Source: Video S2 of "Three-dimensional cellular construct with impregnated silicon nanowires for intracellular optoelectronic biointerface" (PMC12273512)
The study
The authors embed free-standing light-responsive silicon nanowires in alginate and/or collagen scaffolds, let cultured cells take them up, and use a focused laser on a single nanowire to stimulate a chosen cell.

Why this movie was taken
It tests the stimulation in normal human dermal fibroblasts (NHDFs) grown in a 3D scaffold, for comparison with flat 2D cultures. Cells are loaded with the calcium dye Fluo-4 and imaged in one plane by spinning disc confocal; cells above or below are not imaged. A 10 ms, 640 nm laser pulse is aimed at one nanowire. Left: Fluo-4 fluorescence (green, brighter when calcium rises). Right: the same field as dF/F, the relative fluorescence change at each pixel, in false colour; no colour key is shown. Movement or shape change can also alter dF/F. No clock, scale bar or stimulation mark is visible in the frames checked; the frame interval is not stated.

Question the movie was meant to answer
Does calcium signal change in any of the cells after the laser pulse, and if so where and when?

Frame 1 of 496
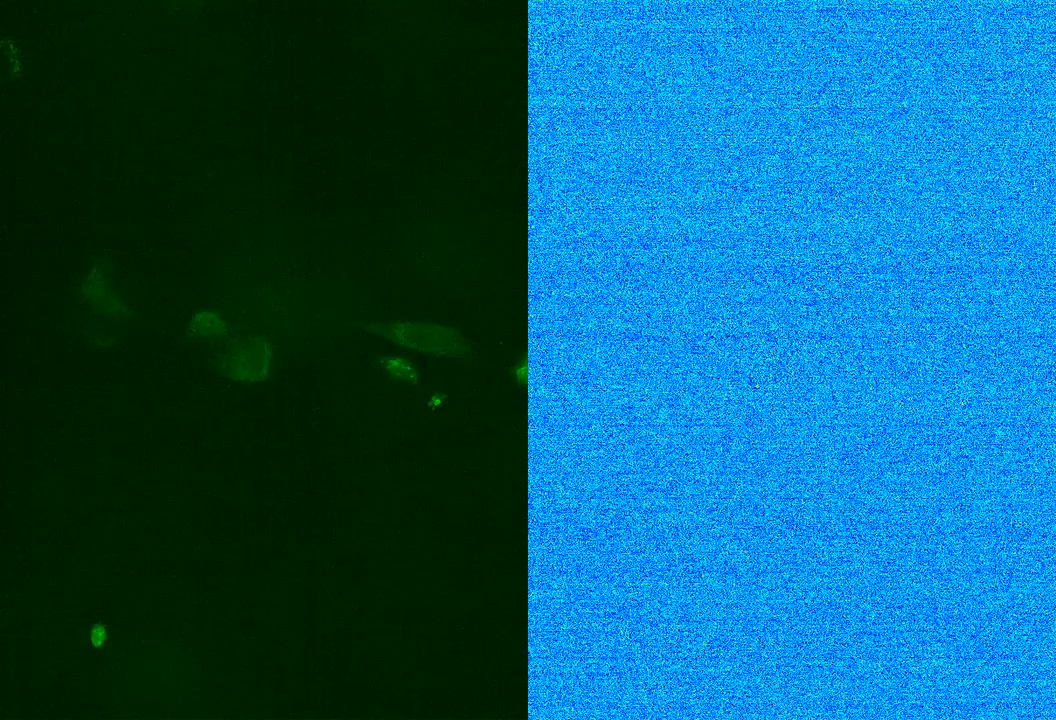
These human dermal fibroblasts sit at different depths in a hydrogel, so the imaging plane cuts only a few of them. One is a spindle, the usual form of a spread fibroblast, and two rounder cells touch. Several small, compact bodies are brighter and granular, perhaps because dye has collected in their organelles or because they are rounded, stressed cells, so their brightness need not mean high calcium.

A resting fibroblast keeps cytosolic calcium near 100 nM, against millimolar levels outside, by pumping it out of the cell and into the endoplasmic reticulum. Opening membrane channels or IP3 receptors on the reticulum lets calcium flood the cytosol, where Fluo-4 binds it and brightens. In other work, fibroblasts pass such signals on through gap junctions or released ATP. The laser will strike one nanowire, which may perturb its cell by local heating or photoelectrochemical current. The test is whether that cell responds, and whether neighbours follow despite sparse contacts.

For now the cells appear to be at baseline: Fluo-4 is dim in the spindle and the touching pair, and dF/F shows noise with no cell outlines. Two pinpoint specks, near the pair and a granular body, are too small to call signals. Which cell holds the targeted nanowire cannot be seen.

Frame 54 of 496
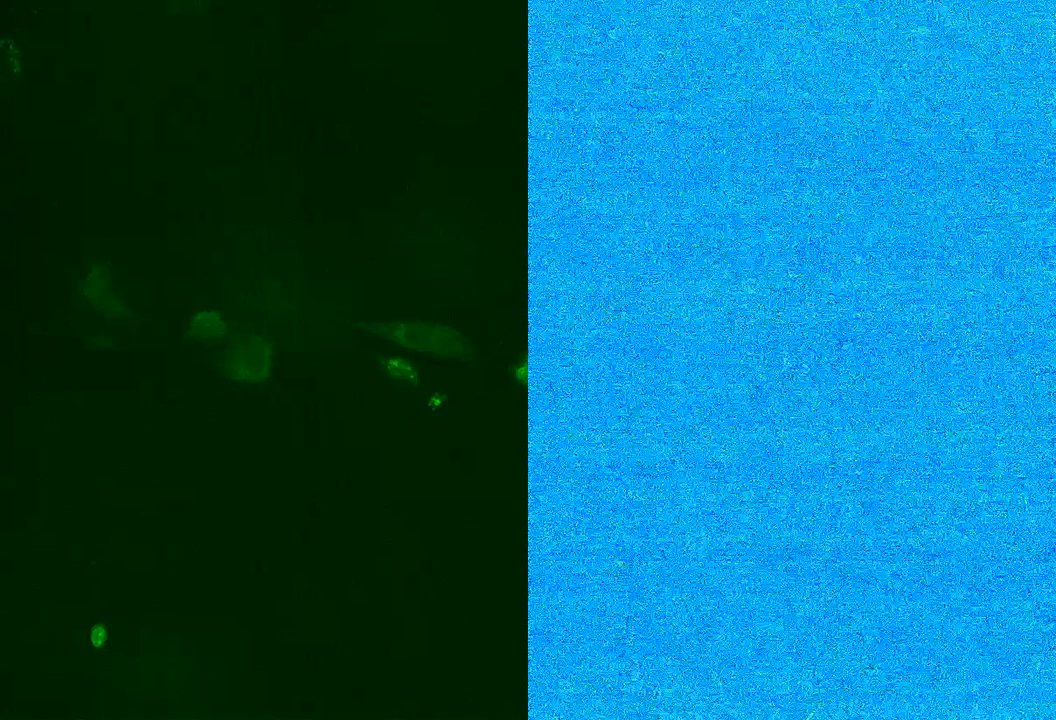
The fibroblasts are still at rest, with no sign of calcium entry or store release: Fluo-4 in the spindle and the touching pair stays at its starting level, and dF/F shows no cell outline standing out from the noise. Calcium leak and pumping are therefore probably still balanced in these cells, though small or very local releases could be lost in the noise. The cells also keep their shape and place, so this is a stable baseline against which a later rise can be judged.

The granular bodies stay bright without flickering, which fits dye held in organelles but would also fit steadily raised calcium, since dF/F reveals only change. The two specks noted at the start have not persisted, so they were probably noise. Either the laser has not fired yet, or it has fired without a detectable response in this plane; the frames cannot tell these apart.

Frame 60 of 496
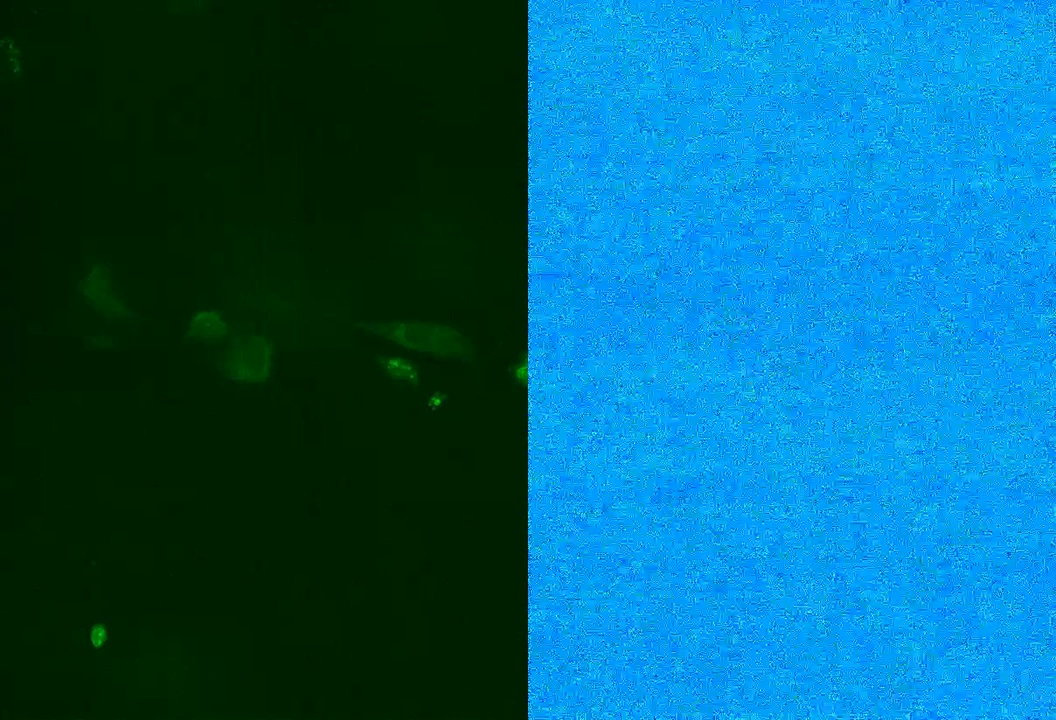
The fibroblasts remain at rest: across these few frames neither the spindle nor the touching pair gains Fluo-4 signal, and no cell shape emerges from the dF/F noise. The change in grain of the dF/F map covers cells and empty gel alike, so it comes from noise and video compression, not from calcium.

This extends the baseline only slightly. A large store release or channel opening usually raises Fluo-4 across a fibroblast within about a second and takes many seconds to be pumped away, so one under way in an in-focus cell should show as a cell-shaped patch unless it were weak. None does, and no cell contracts or shifts either. The granular bodies also hold steady, which still does not separate trapped dye from constantly raised calcium. Whether the pulse has been delivered remains unknown.

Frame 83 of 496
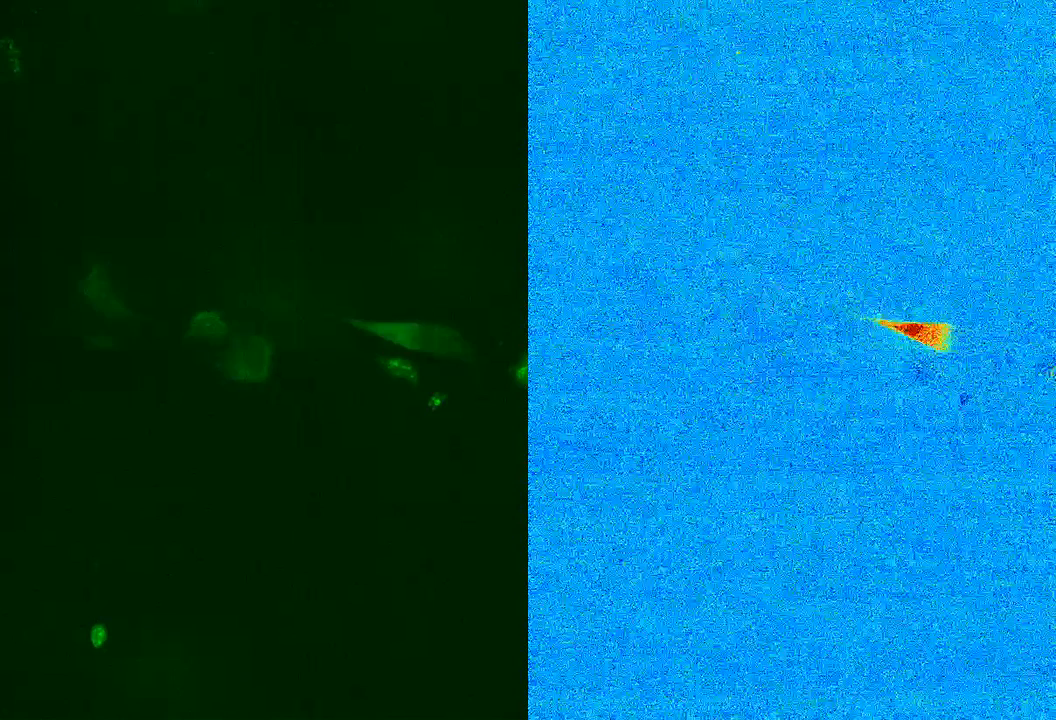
The spindle-shaped fibroblast has begun a calcium response, the first in this movie: Fluo-4 brightens from its tapered end to just past mid-cell, while the opposite end stays near baseline. The cell was quiet in the image immediately before, so calcium filled over half the cell within one imaging step.

A rise with a soft front at mid-cell suggests a wave caught in transit. Calcium probably entered or was released in the tapered half, and IP3 receptors, sensitised by calcium itself, may be relaying it. The strongest dF/F lies inside that half, but this need not mark the nanowire. The timing points to the laser: this is the 51st distinct image, and two other movies of the study, one of another sparse field and one of a dense culture, also first respond at exactly the 51st. A spontaneous wave is therefore unlikely, although no pulse is marked.

The touching pair shows no response. The small granular body beneath the spindle starts to lose signal in this same image, without clearly shifting.

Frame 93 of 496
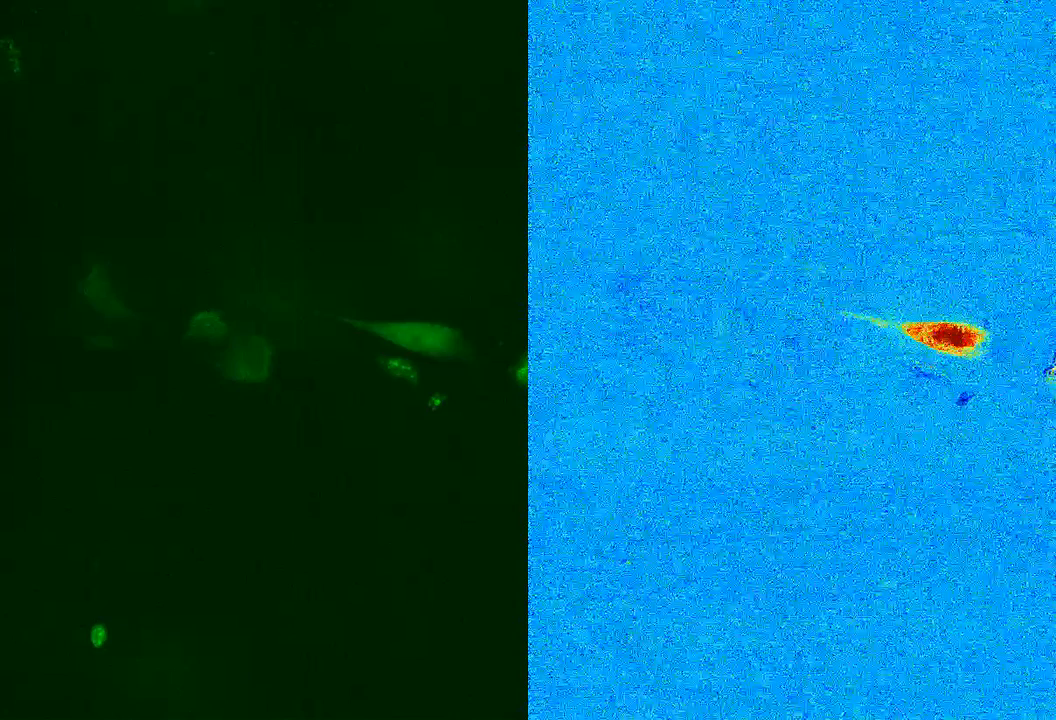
The calcium wave has nearly crossed the spindle-shaped fibroblast, confirming that the mid-cell boundary seen earlier was an advancing front. The front slows markedly as it moves through the wide body toward the blunt end, although dF/F behind it does not weaken and the strongest part shifts from near the taper into the body. Slowing is what calcium spreading from an entry or release site in the tapered half would do as its gradient flattens. Release through IP3 receptors may assist it, but a steadily self-renewing wave fits less well. A weaker rise also appears farther out along the thin process.

The taper is already dimming while the body still brightens, so the signal leaves first from where it began. Pumps, receptor inactivation or cytoplasm leaving the taper could each do this. The peak in the body may include the nucleus, where Fluo-4 often reads brighter.

The touching pair remains quiet. The small granular body keeps losing signal, by about a tenth, more than its slight movement explains. The body at the field's edge, with its mixed bright-and-dark rim, is being displaced away from the spindle, as if the gel between them were starting to relax.

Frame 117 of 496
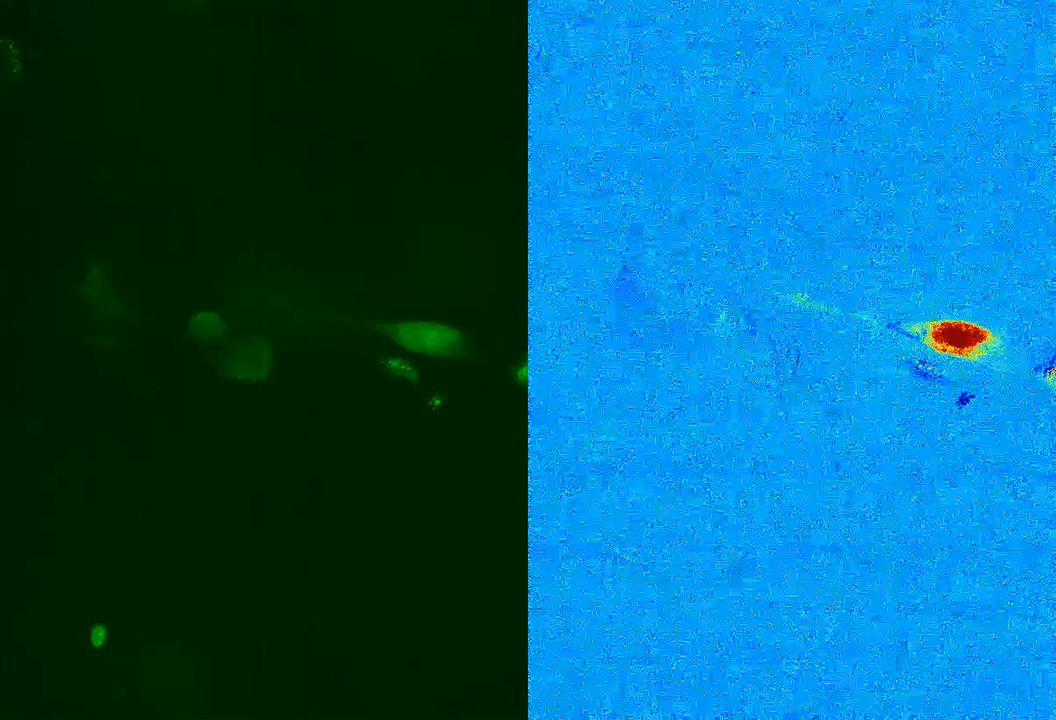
The spindle-shaped fibroblast still gains calcium signal in its body while the tapered side, where the response was first seen, empties. The strongest dF/F becomes a compact oval in the wide part, probably the nucleus and surrounding cytoplasm. Fluo-4 itself is not at its display limit and still climbs there, so the cell has not yet reached its peak.

A weak rise also travels outward along the thin process, its far stretch lighting up as the nearer part fades, so the signal spread both ways from the taper.

By the end, dF/F at the base of the process falls below baseline, which calcium removal alone would not readily explain. The whole cell's Fluo-4 barely changes meanwhile, so cytoplasm has probably been drawn from the taper into the body. Calcium-driven actomyosin could pull it in. Yet the body at the field's edge and the smaller cell of the touching pair both shift away from the spindle, by about 4% and 2% of the spindle's width, while the distant granular body stays put. A cell tightening its grip would tow neighbours inward, so loss of its hold on the gel, letting the gel recoil, fits better.

The small granular body has lost about a quarter of its signal. The touching pair shows no cell-wide rise.

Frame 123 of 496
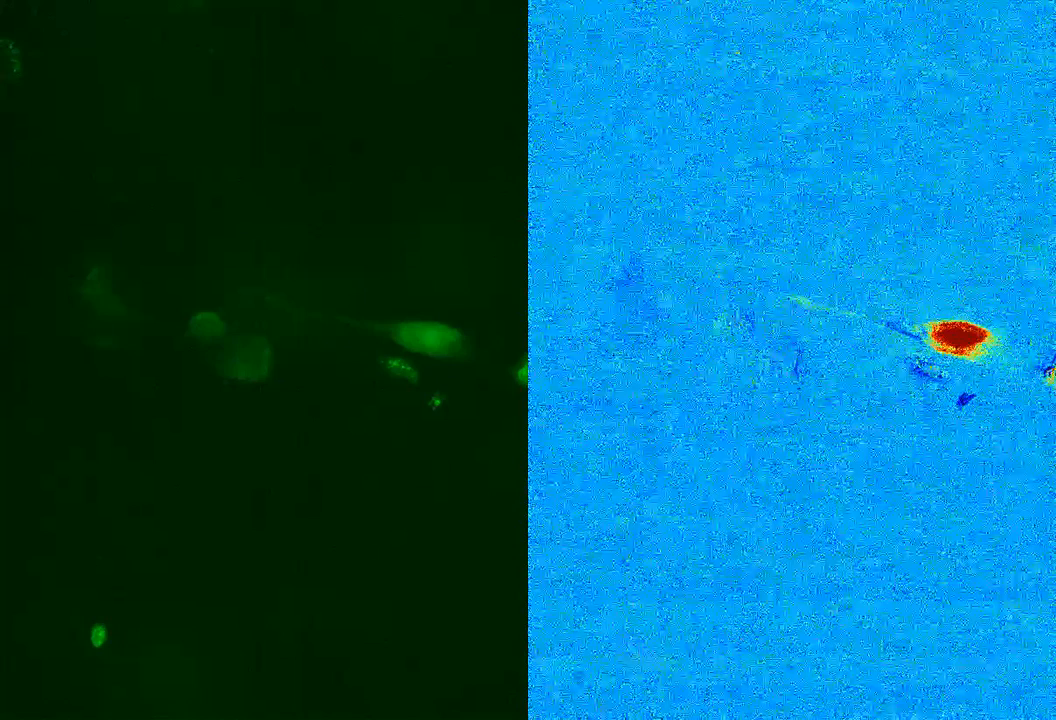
The spindle-shaped fibroblast is holding calcium high in its body, so release or entry there still roughly matches removal. Fluo-4 in the body creeps up slightly rather than falling, so this is a true plateau and not a decline hidden by the dF/F display. Meanwhile the weak shoulder toward the taper shrinks as the tapered side goes on emptying. Cytoplasm arriving from the taper, slow nuclear clearance or continued entry through store-operated channels could each sustain the plateau.

The far stretch of the thin process also stays weakly raised, with no sign of travelling farther, so its outward spread has probably stalled or moved out of plane. The base of the process remains steadily below baseline, which favours a lasting shape or focus change over a passing calcium undershoot.

In the touching pair, dF/F shows slight dips along edges facing the spindle and a faint rise on the smaller cell's opposite side. Both edges fit a small displacement away from the spindle, not calcium passed on from it.

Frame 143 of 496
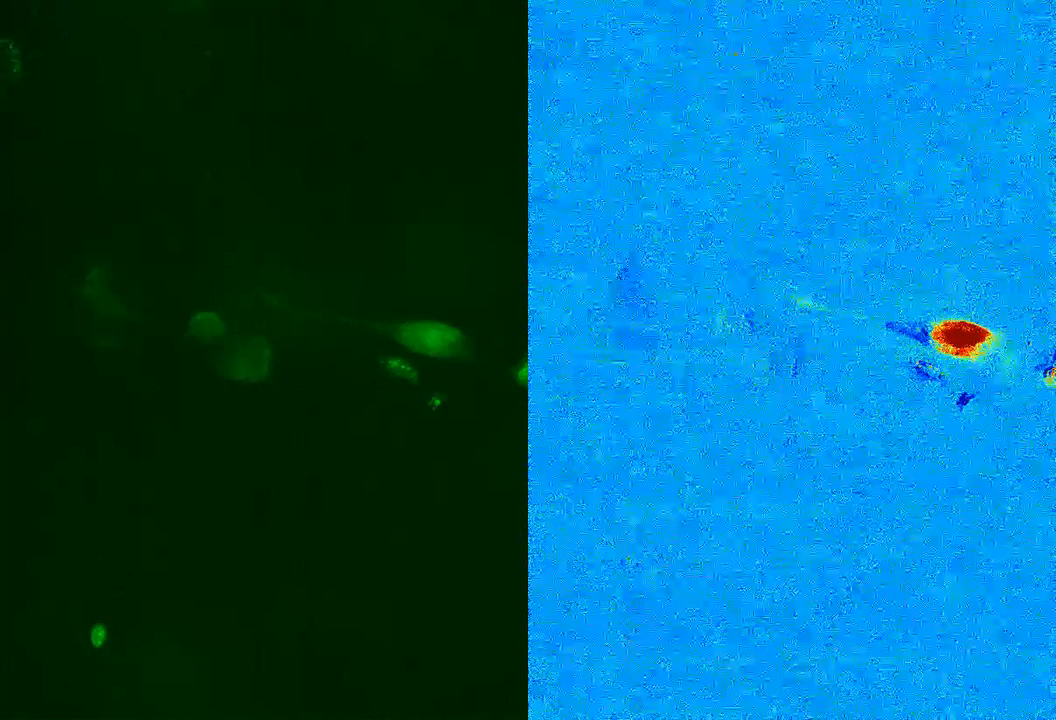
The spindle-shaped fibroblast still holds calcium high in its body, while its tapered side goes on drawing in, now more slowly. The strongest dF/F keeps its size, but its taper-side edge shifts slightly toward the blunt end, and the below-baseline zone at the base of the process widens until it meets the body. Fluo-4 shows that shoulder narrowing too, so cytoplasm has probably left this region. In other fibroblasts calcium activates RhoA and ROCK through calmodulin [PMC11548655], which could drive such a retraction. The pair and the edge body remain displaced away from the spindle, however, so whatever pulls inside the cell, it no longer tows the gel: its tapered end has probably lost its hold.

Fluo-4 in the body reaches its highest level here. A plateau that has far outlasted the wave's crossing favours continued entry, perhaps through store-operated channels or a slowly sealing membrane leak, or impaired removal, over a single brief release.

The thin process keeps only a weak rise at its far end. The touching pair shows no cell-wide rise, so the response remains confined to one cell in this plane.

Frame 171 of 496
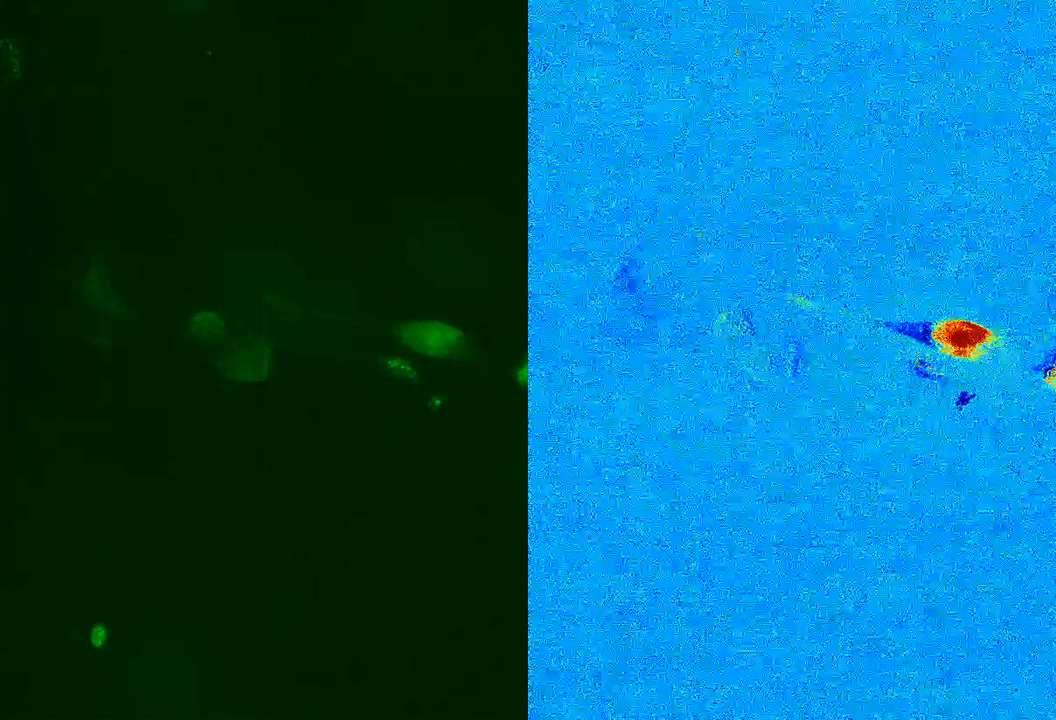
The spindle-shaped fibroblast has started to clear calcium from its body, so removal now slightly outpaces release and entry. The strongest dF/F core shrinks and breaks up while the raised patch around it keeps nearly the same outline, which fits falling calcium better than a cell drawing in. The decline is slow beside the abrupt onset, as expected if membrane and reticulum pumps work against residual entry. The last high core probably includes the nucleus, which exchanges calcium with the cytosol through its pores. This slow recovery makes a large, unrepaired membrane leak less likely, though a small or resealing one remains possible.

The base of the process falls further below baseline without spreading much. Tapering may be continuing there, or fading calcium may be unmasking cytoplasm already lost. The far stretch of the process remains only weakly raised.

The touching pair keeps its adjacent rises and dips, still suggesting displacement. No second cell has responded in this plane.

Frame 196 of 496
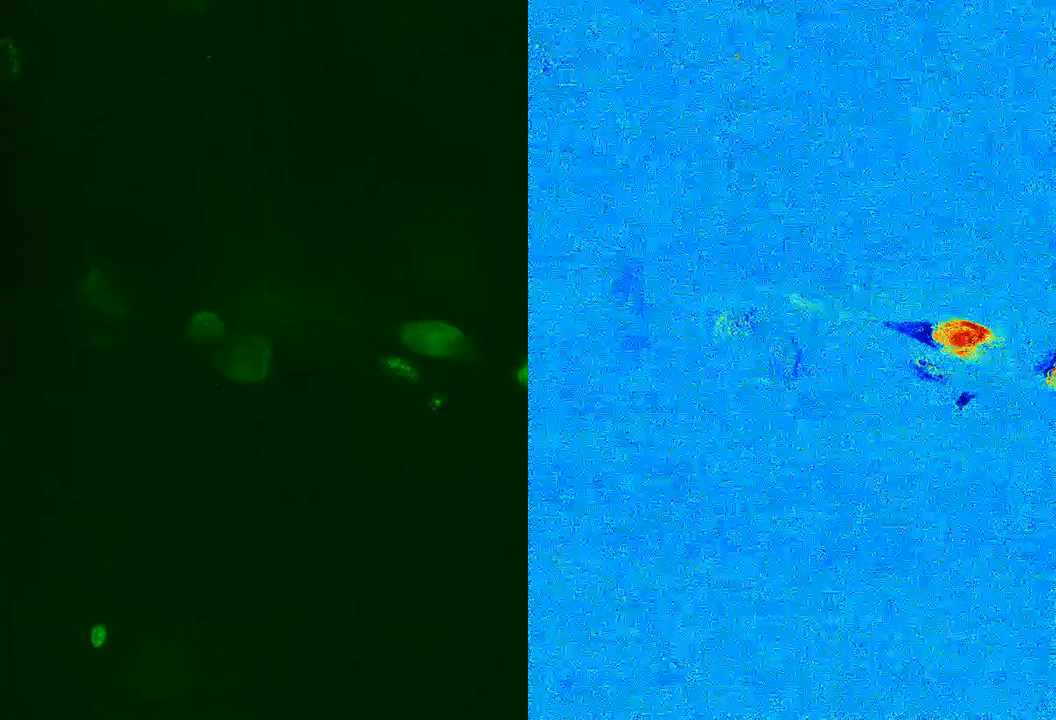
The spindle-shaped fibroblast keeps clearing calcium from its body, slowly and without a second rise, so pumping still only modestly exceeds release and entry. Roughly a third of the remaining rise in Fluo-4 goes over this interval. The dF/F falls step by step across the raised patch while its outline stays nearly fixed, leaving a smaller oval core that is probably the nucleus and nearby cytoplasm. Bleaching or dye leakage could add to the decline, but the touching pair shows no matching fall.

The base of the process stays below baseline without spreading, so the retraction there has probably settled into a new shape. The far stretch of the process remains weakly raised although the body is recovering. A thin process should clear calcium quickly, so this lasting signal may now reflect displacement more than calcium.

The touching pair shows no cell-wide response. Its edge dips deepen because the smaller cell has now moved about 4% of the spindle's width away from it, so the gel has gone on relaxing after the taper stopped drawing in.

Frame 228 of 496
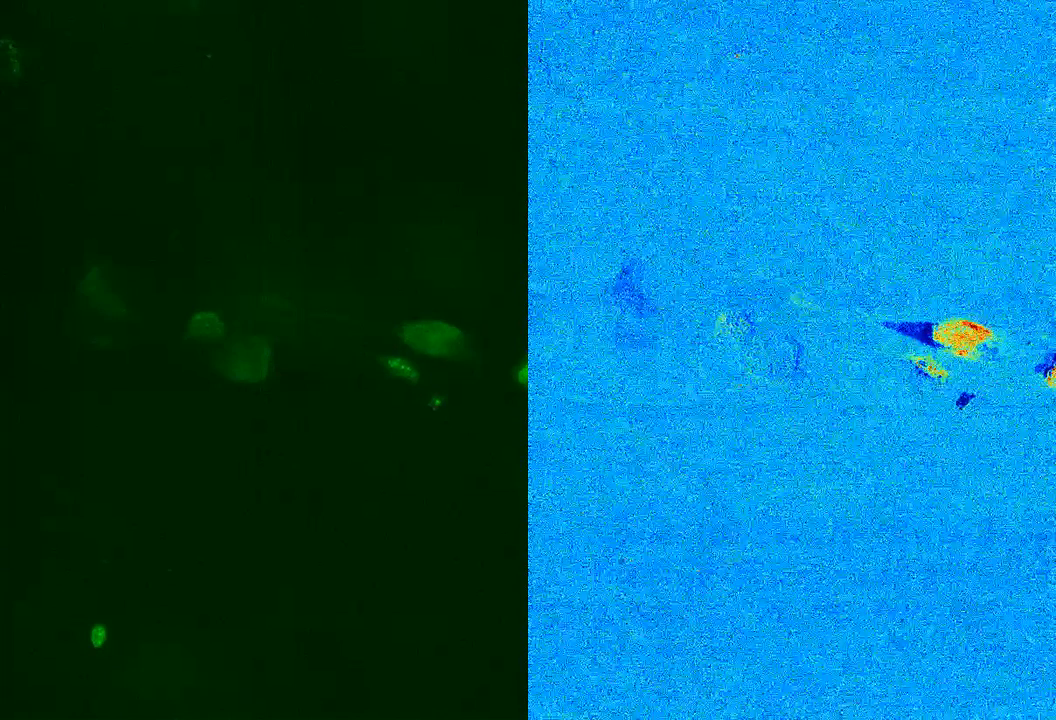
The spindle-shaped fibroblast continues to clear calcium from its body, slowly and without a second rise. The central core of high dF/F dissolves to intermediate levels, and the strongest remnants now lie along the upper margin and toward the blunt end. This weakens my suggestion that the last core was a slow-clearing nucleus; the recovery may instead be finishing where the wave arrived last, or a slight edge shift may be adding signal there. The far stretch of the process also begins to fade, so some of its lingering rise was probably calcium after all.

The larger granular body just beneath the spindle moves from patchy dips to a mostly positive dF/F, starting about midway through this interval and building gradually. A slow calcium rise, perhaps triggered by ATP from the spindle, is possible, but its bright granules moving or refocusing would look similar, and some dips remain at its edge. The smaller granular body goes the other way and stays well below its starting brightness, so the two do not share one focus change. The faint distant cell holds steady at its earlier, slightly dimmed level. The touching pair still shows no cell-wide response.

